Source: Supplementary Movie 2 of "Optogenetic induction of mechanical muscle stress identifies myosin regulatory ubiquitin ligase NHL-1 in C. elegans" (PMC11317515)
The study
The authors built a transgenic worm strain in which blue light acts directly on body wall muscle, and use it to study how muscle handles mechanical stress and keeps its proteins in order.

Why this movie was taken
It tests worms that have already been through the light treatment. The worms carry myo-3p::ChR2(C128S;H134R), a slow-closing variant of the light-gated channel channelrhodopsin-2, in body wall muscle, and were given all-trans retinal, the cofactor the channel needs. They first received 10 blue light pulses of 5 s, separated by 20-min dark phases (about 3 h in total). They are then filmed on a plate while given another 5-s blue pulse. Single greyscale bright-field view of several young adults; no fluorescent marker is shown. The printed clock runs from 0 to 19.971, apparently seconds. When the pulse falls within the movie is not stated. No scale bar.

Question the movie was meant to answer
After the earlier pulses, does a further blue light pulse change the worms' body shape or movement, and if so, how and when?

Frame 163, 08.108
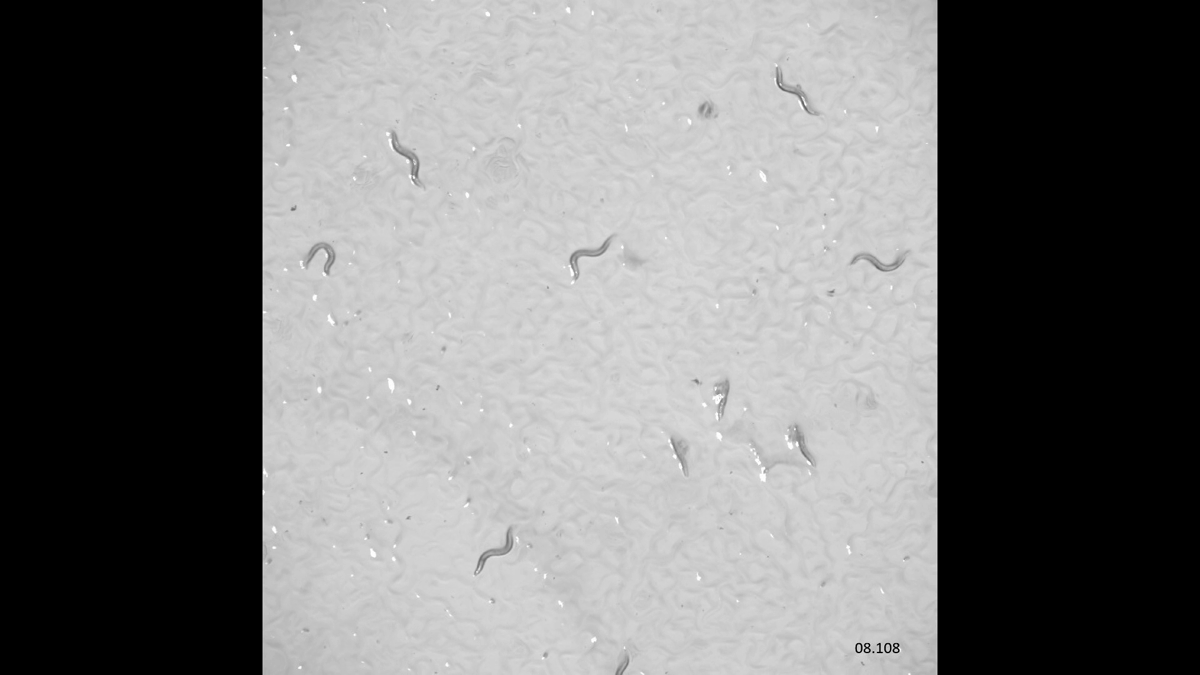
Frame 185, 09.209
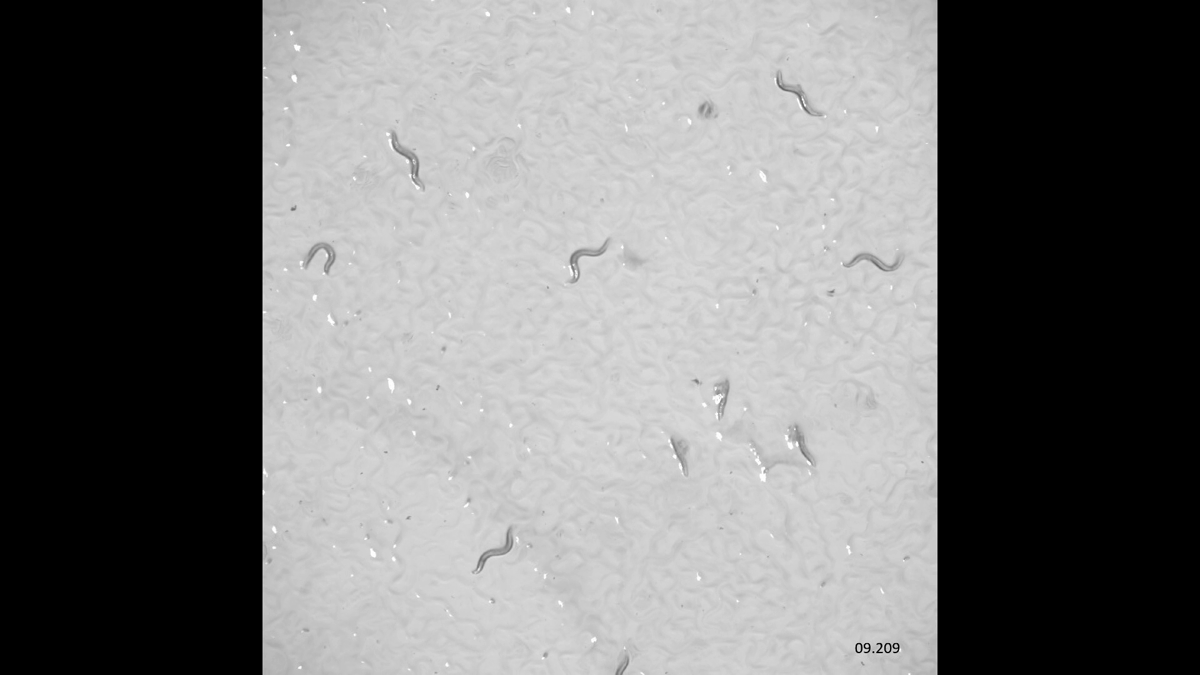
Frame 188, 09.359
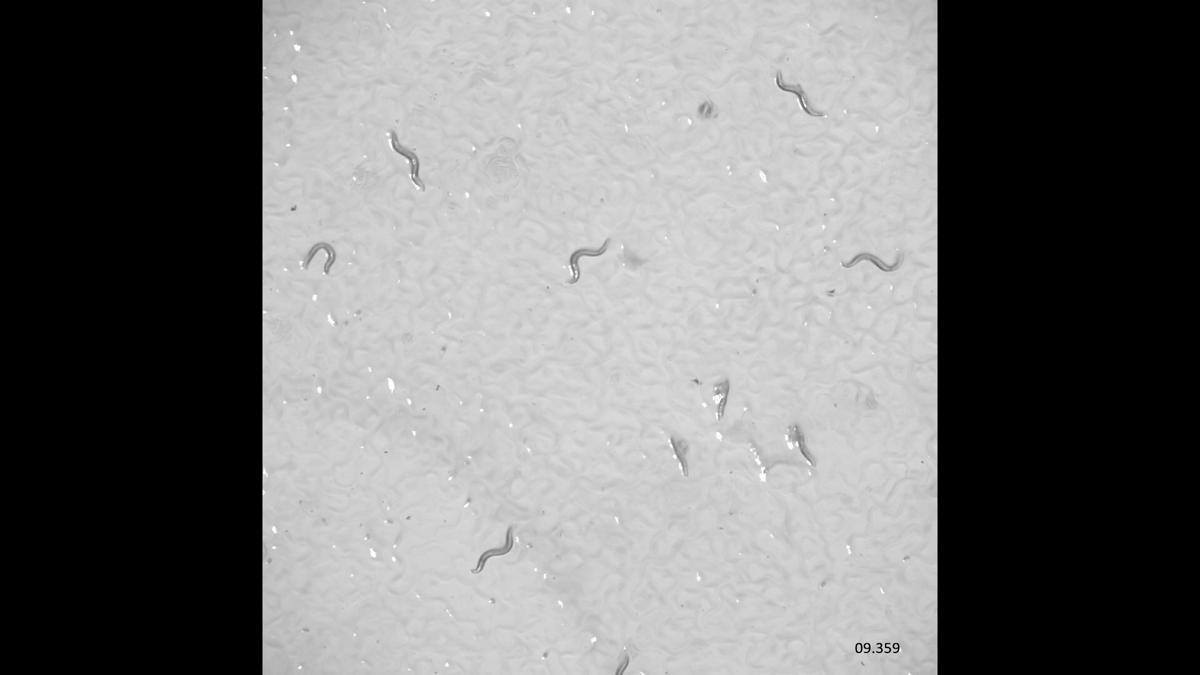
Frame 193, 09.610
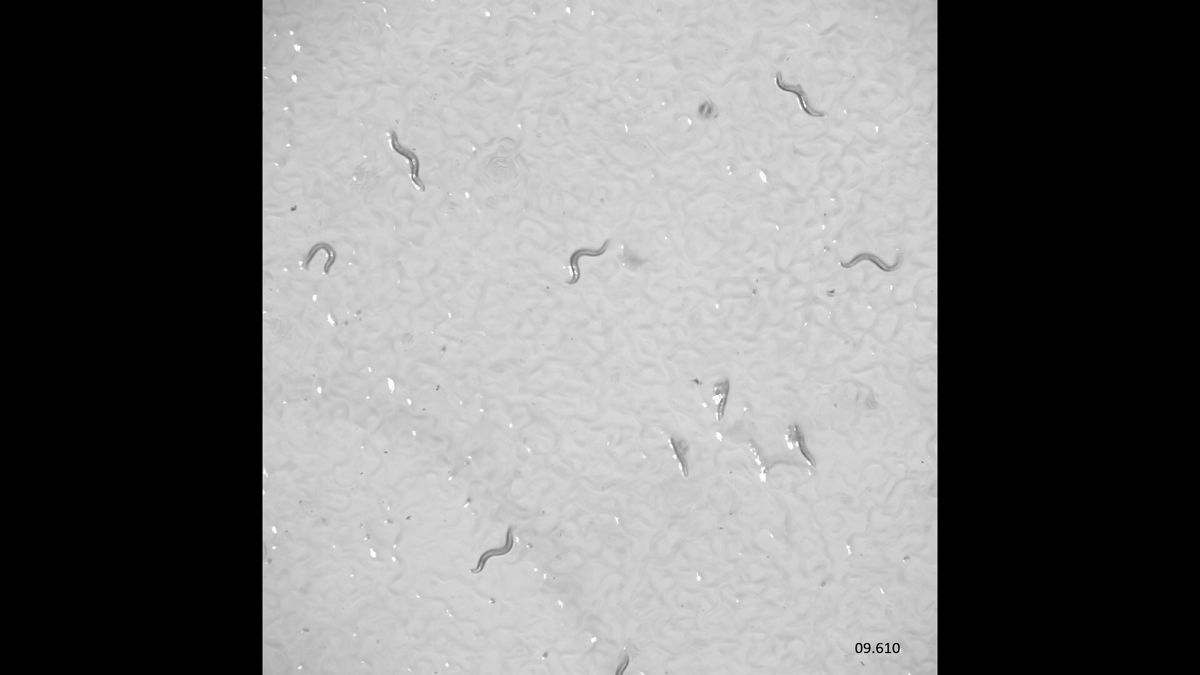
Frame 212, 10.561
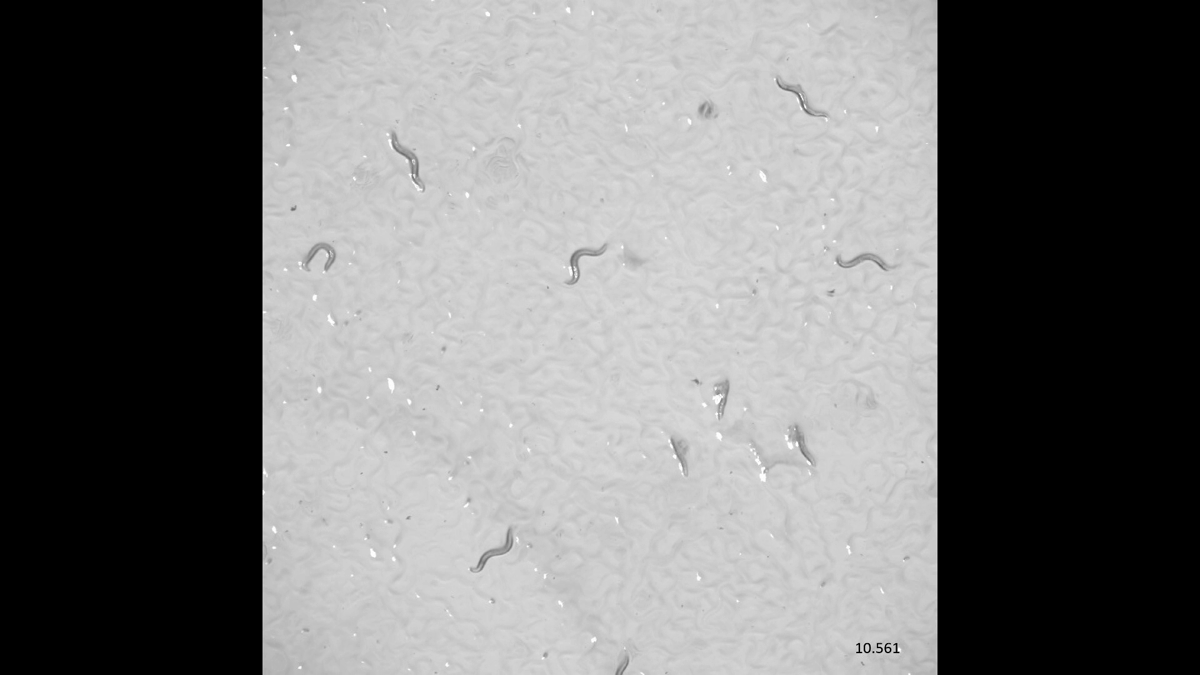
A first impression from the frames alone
Crawling returns while the body stays at its contracted length. Seen: midlines shorten by about 6 to 14% and do not recover. Even so, the central worm starts sliding in the last second before 8.1 s, the right-hand worm crawls from about 9.2 s, and the upper right worm travels about an eighth of its length after 17.5 s. Established: travelling bends need one side to be longer than the other, which whole-body contraction should suppress. Inference: tone from the channel and phasic drive from motor neurons add together, either because the channel holds muscle below its maximum force or because GABA input can still relax one side. Movement stopped first and returned at constant length, so something other than tone itself seems to have changed within a few seconds, such as muscle excitability, calcium handling or neural drive.

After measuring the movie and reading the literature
Worms resume crawling while still light-contracted
In one movie of worms that had already had ten light pulses, another pulse shortened four of six worms clearly and, within about three seconds of the light coming on, three of those four were again passing bends along a body that had not regained its length, whereas worms filmed during their first pulse stayed frozen.

What is not tested comes first: no muscle calcium, voltage, light dose, mutant or same-worm comparison exists in these files, so the cause is inference, and there is only one movie of pre-treated worms.

A worm crawls by shortening one side while the other lengthens, and passing that bend along. Here blue light opens a slow-closing channel in body wall muscle, so both sides should contract together. These worms had already had ten pulses.

The observation holds for a smaller group than six. The light is on from 4.55 to about 11.3 s. Four of six worms shorten clearly, by about 9-13%, mostly within two seconds, and none regains its length; in the other two the shortening vanishes at stricter thresholds. Three of the four then crawl again, from 7.3, 7.4 and 7.7 s, with the light still on. The fourth never restarts. Bends travel along the body, so this is not passive sliding. They are as deep as before in two of the three and about a fifth shallower in the upper right worm.

Some measurements go the other way. Two worms lengthen by 2-3 px near restart, partly because tips emerge from glints. Mid-body width, which ignores tips, stays raised in the central worm, but the upper right worm thins during its late bout, and the right-hand worm never widens measurably. Constant length is therefore approximate, and constant tone is unproven.

In Movie 1, worms in their first pulse, four of four tracked worms shorten by 11-17% and then show no wave for 19 s, though the same tracking sees them crawl beforehand; a fifth also falls still. The movies differ in zoom and pulse length. Nor does shortening alone predict arrest: one naive worm shortened only about 11% and froze, while a pre-treated worm shortened 13% and crawled.

The simplest reading is an incomplete block. This channel contracts muscle less on repeated pulses, and muscle held below its maximum can still be driven on one side. Worms carrying a sister channel were described as contracted yet moving in an uncoordinated way. A light-driven escape could add to it, since the three restarts fall within 0.4 s of each other, but bouts in the dark and frozen naive worms argue against it as the whole story. The reader's step, that something besides tone changed within seconds, is not shown.

The authors partly report it: 'slow movement' in the legend, residual velocity and motility in Figs S1a and 2d, though their rebuttal says 'movement paralysis'. What is left is the stop-and-restart timing in three worms. The test is pulse one against pulse eleven in the same worms, with muscle calcium, in lite-1 and unc-49 backgrounds.

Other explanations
1. Light-driven escape, possibly through LITE-1 (about 20%, can coexist). FOR: three first restarts lie within 0.4 s of each other with the light on; C, R and weakly UR move opposite to their pre-pulse direction, as does L in its weak bout; blue light rouses ivermectin-paralysed worms through LITE-1. AGAINST: only about 10 uW/mm2; naive worms under nominally the same light stayed still; C, UR and UL have bouts in the dark; 3 of 6 worms did not restart then. Heads not securely identified. Needs lite-1 worms: not available. 
2. Rapid neuromuscular adaptation at constant tone, the reader's reading (about 12%). FOR: stop then restart without regained length. AGAINST: no tone measure, absent in naive worms, UR thins late. 
3. Partial relaxation during bouts (about 5%). FOR: UR width, and 2-3 px length rises in C and UR. AGAINST: C keeps shortening and widening; none regains its length. 
4. Weaker effective light or mosaic expression (about 5%). FOR: spread between worms. AGAINST: intensity reported as matched and above saturation. 
5. Artefact of glints or contrast (about 3%). AGAINST: waves persist after light-off and the plate is still.

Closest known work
Nearest: PMC3080377 (opened): ChR2(C128S) in muscle gives about 10% contraction lasting minutes; daylight causes 'marked contraction and uncoordinated locomotion'; effect falls with prolonged use. Same: contracted worms that still move. Left as new: timing of arrest and restart within one pulse, and travelling bends measured without regained length, in 3 worms of one movie.
PMC5794093 (opened): same double mutant, contraction reduced 19% by the third pulse; length only in the passages read.
PMC10486475 (opened): levamisole-adapting mutants move again after hours with falling calcium and relaxation to 85% length at 10 h; differs in time scale and relaxation.
PMC7986531 (opened): worms shrink after harsh touch; GABA mutants shrink more and move slowly; transient, not imposed tone.
PMC13110406 (opened): LITE-1-dependent arousal from ivermectin paralysis under blue light; drug paralysis, high-power illumination.
PMC4731793 (abstract only): optogenetic contraction in trapped worms.

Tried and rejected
Simple threshold midlines lost pale tips; replaced by background subtraction and tested at three thresholds. Passive sliding from contraction: rejected for C, UR, R and UL because bends travel. Stage drift and repeated frames: rejected. Full re-lengthening at restart: rejected; partial relaxation in UR's late bout is not. Counting UL and L as contracted crawlers: dropped, since their shortening vanishes at higher thresholds. Mid-body width as a tip-free tone measure: supports C, mixed in UR, uninformative in R. Head identification: not secure, so forward or backward is not claimed.

